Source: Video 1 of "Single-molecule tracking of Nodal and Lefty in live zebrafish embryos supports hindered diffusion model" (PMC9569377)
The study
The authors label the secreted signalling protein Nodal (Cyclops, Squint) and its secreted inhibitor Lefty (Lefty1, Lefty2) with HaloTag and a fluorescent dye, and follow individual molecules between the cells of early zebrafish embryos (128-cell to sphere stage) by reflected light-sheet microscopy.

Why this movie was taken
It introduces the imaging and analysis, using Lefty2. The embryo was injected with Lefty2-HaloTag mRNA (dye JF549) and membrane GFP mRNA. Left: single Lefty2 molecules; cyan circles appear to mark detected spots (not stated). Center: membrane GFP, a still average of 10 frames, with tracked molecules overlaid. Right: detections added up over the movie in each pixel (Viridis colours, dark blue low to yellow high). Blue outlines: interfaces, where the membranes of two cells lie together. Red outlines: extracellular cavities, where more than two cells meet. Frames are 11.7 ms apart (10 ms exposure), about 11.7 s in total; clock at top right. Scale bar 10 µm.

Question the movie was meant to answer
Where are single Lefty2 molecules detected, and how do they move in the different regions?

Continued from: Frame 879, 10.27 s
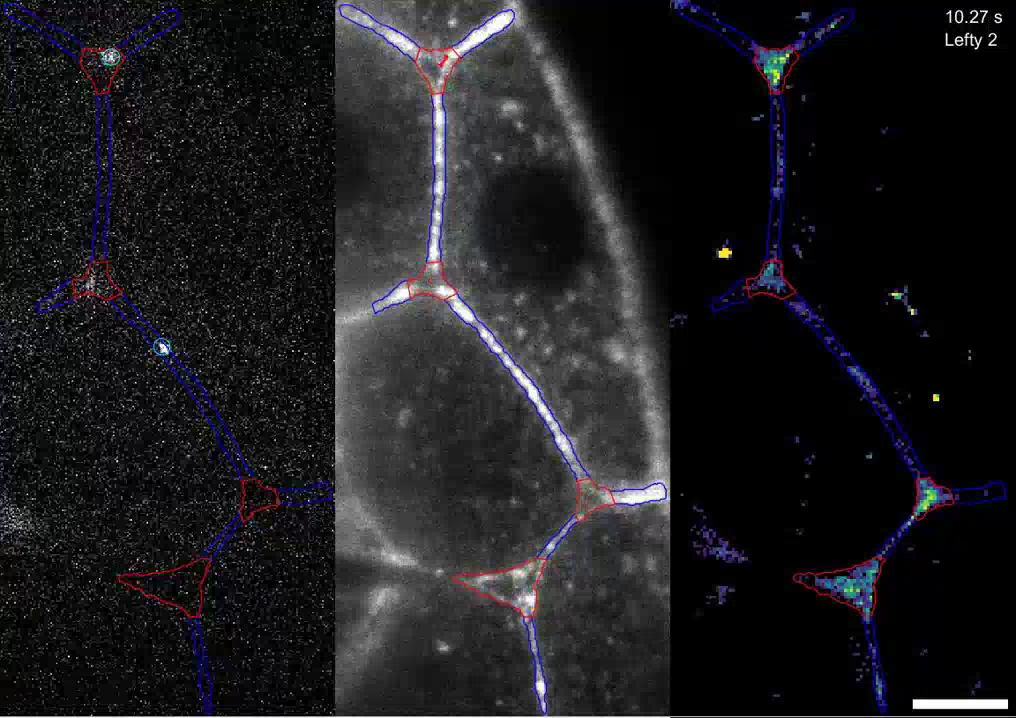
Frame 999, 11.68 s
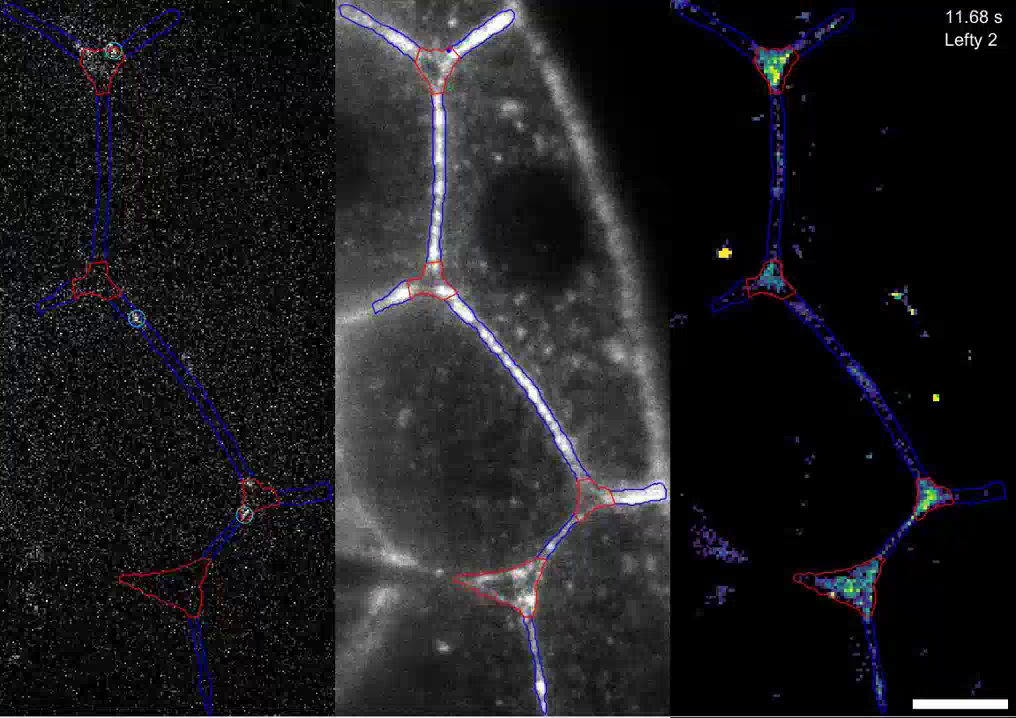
Lefty2 makes two clear stops, one in a cleft and one at a cavity wall. In the vertical interface, a bright spot stays within about 0.5 µm from 10.37 to 10.48 s and has nearly vanished in the next exposures. At the lowest cavity's lower wall, a spot stays within about 0.5 µm from 11.19 to 11.49 s, 0.3 s in all, and leaves a new bright pixel on the map. A molecule loose in fluid would have crossed the cavity in that time, so it is probably bound to membrane or extracellular material there, and cavity counts are not all fast fluid molecules. It is gone by 11.68 s.

The diagonal contact's bright spot is last seen at 10.34 s. Later spots there are brief, including one near the old patch at 11.44 s and others near its upper end and the short interface's upper mouth at 11.68 s, as expected for repeated visits.

Over the movie, cavities collect about four times more detections per area than interfaces, and detections per frame fall to about a third of their early level, probably through bleaching. Lefty2 appears largely mobile, with transient retention rather than lasting capture, though counts ignore blurred molecules.

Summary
Blastomeres make Lefty2-HaloTag from injected mRNA and appear to secrete it into a continuous extracellular network of fluid cavities joined by narrow clefts. From the first exposures Lefty2 behaves differently by place. Cavities fill with haze, detections and micrometre-scale tracks, then empty within tens to hundreds of milliseconds (0.89 s, 5.05 s), largely independently of one another, as expected for diffusion through fluid and across a thin light sheet. In clefts, molecules move along the membranes, sometimes reversing (5.05–5.41 s), and a few stop for roughly 0.1 to 0.35 s (0.61–0.73 s, 3.62–3.95 s, 7.14–7.30 s, 10.37–10.48 s), which suggests brief binding or hindrance. A cavity wall holds one for 0.3 s (11.19–11.49 s). Many spots over cell bodies are lost within 0.15 s, but a few barely move, one until 7.09 s, probably in vesicles or on membrane. Lefty2 thus appears mostly mobile with short stops. In other work, Lefty2 spreads faster than Nodal over long distances although their local diffusion is similar (PMC4887204), which points to binding as what separates them.

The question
The movie answers this partly. Where is fairly clear: by 11.68 s cavities have collected about 22 detections per µm², and interfaces about 5. The clefts may be narrower than their outlines, and two short interfaces beside cavities come closer (10 to 15). The brightest pixels over cell bodies reflect held molecules counted repeatedly. A second Lefty2 recording from the same study also shows fuller cavities than interfaces.

How is less certain. Where one detection follows one detection 23 ms later, the median shift is about 1.5 µm in cavities and 0.7 µm in interfaces. Blurred fast molecules, lost tracks and mislinking prevent reading diffusion rates or binding times from this, and detections fall about threefold, probably as dye bleaches.

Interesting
1. Lefty2 repeatedly stops in one stretch of the diagonal contact (3.62–3.95, 4.70–4.84, 7.14–7.30 s), whereas at the upper mouth of the short interface it returns often but never stays 0.1 s. The stretch may hold binding sites or a narrow point. Recurrence is moderately sure, binding is not. Compare secreted HaloTag alone, remove Oep or heparan sulphate, and image cleft width by electron microscopy.

2. Cavities brighten in bursts with many simultaneous detections (5.05 s), one lasting about 0.3 s (1.43–1.75 s). This could be several molecules, a complex, or one bright mover smeared into several detections. Confidence in the cause is low. Use shorter stroboscopic exposures, sparser labelling and bleaching-step counts.

3. Over cell bodies, one molecule is held for seven seconds, while another near GFP-marked puncta moves steadily, about 1.8 µm from 5.62 to 7.11 s. Its direction and speed of about 1.2 µm/s suggest motor-driven vesicle transport. The motion is clear, the carrier is a guess. Co-image microtubules, Rab5, Rab11 and Golgi markers, depolymerise microtubules, and use a cell-impermeable HaloTag dye to separate uptake from secretion.

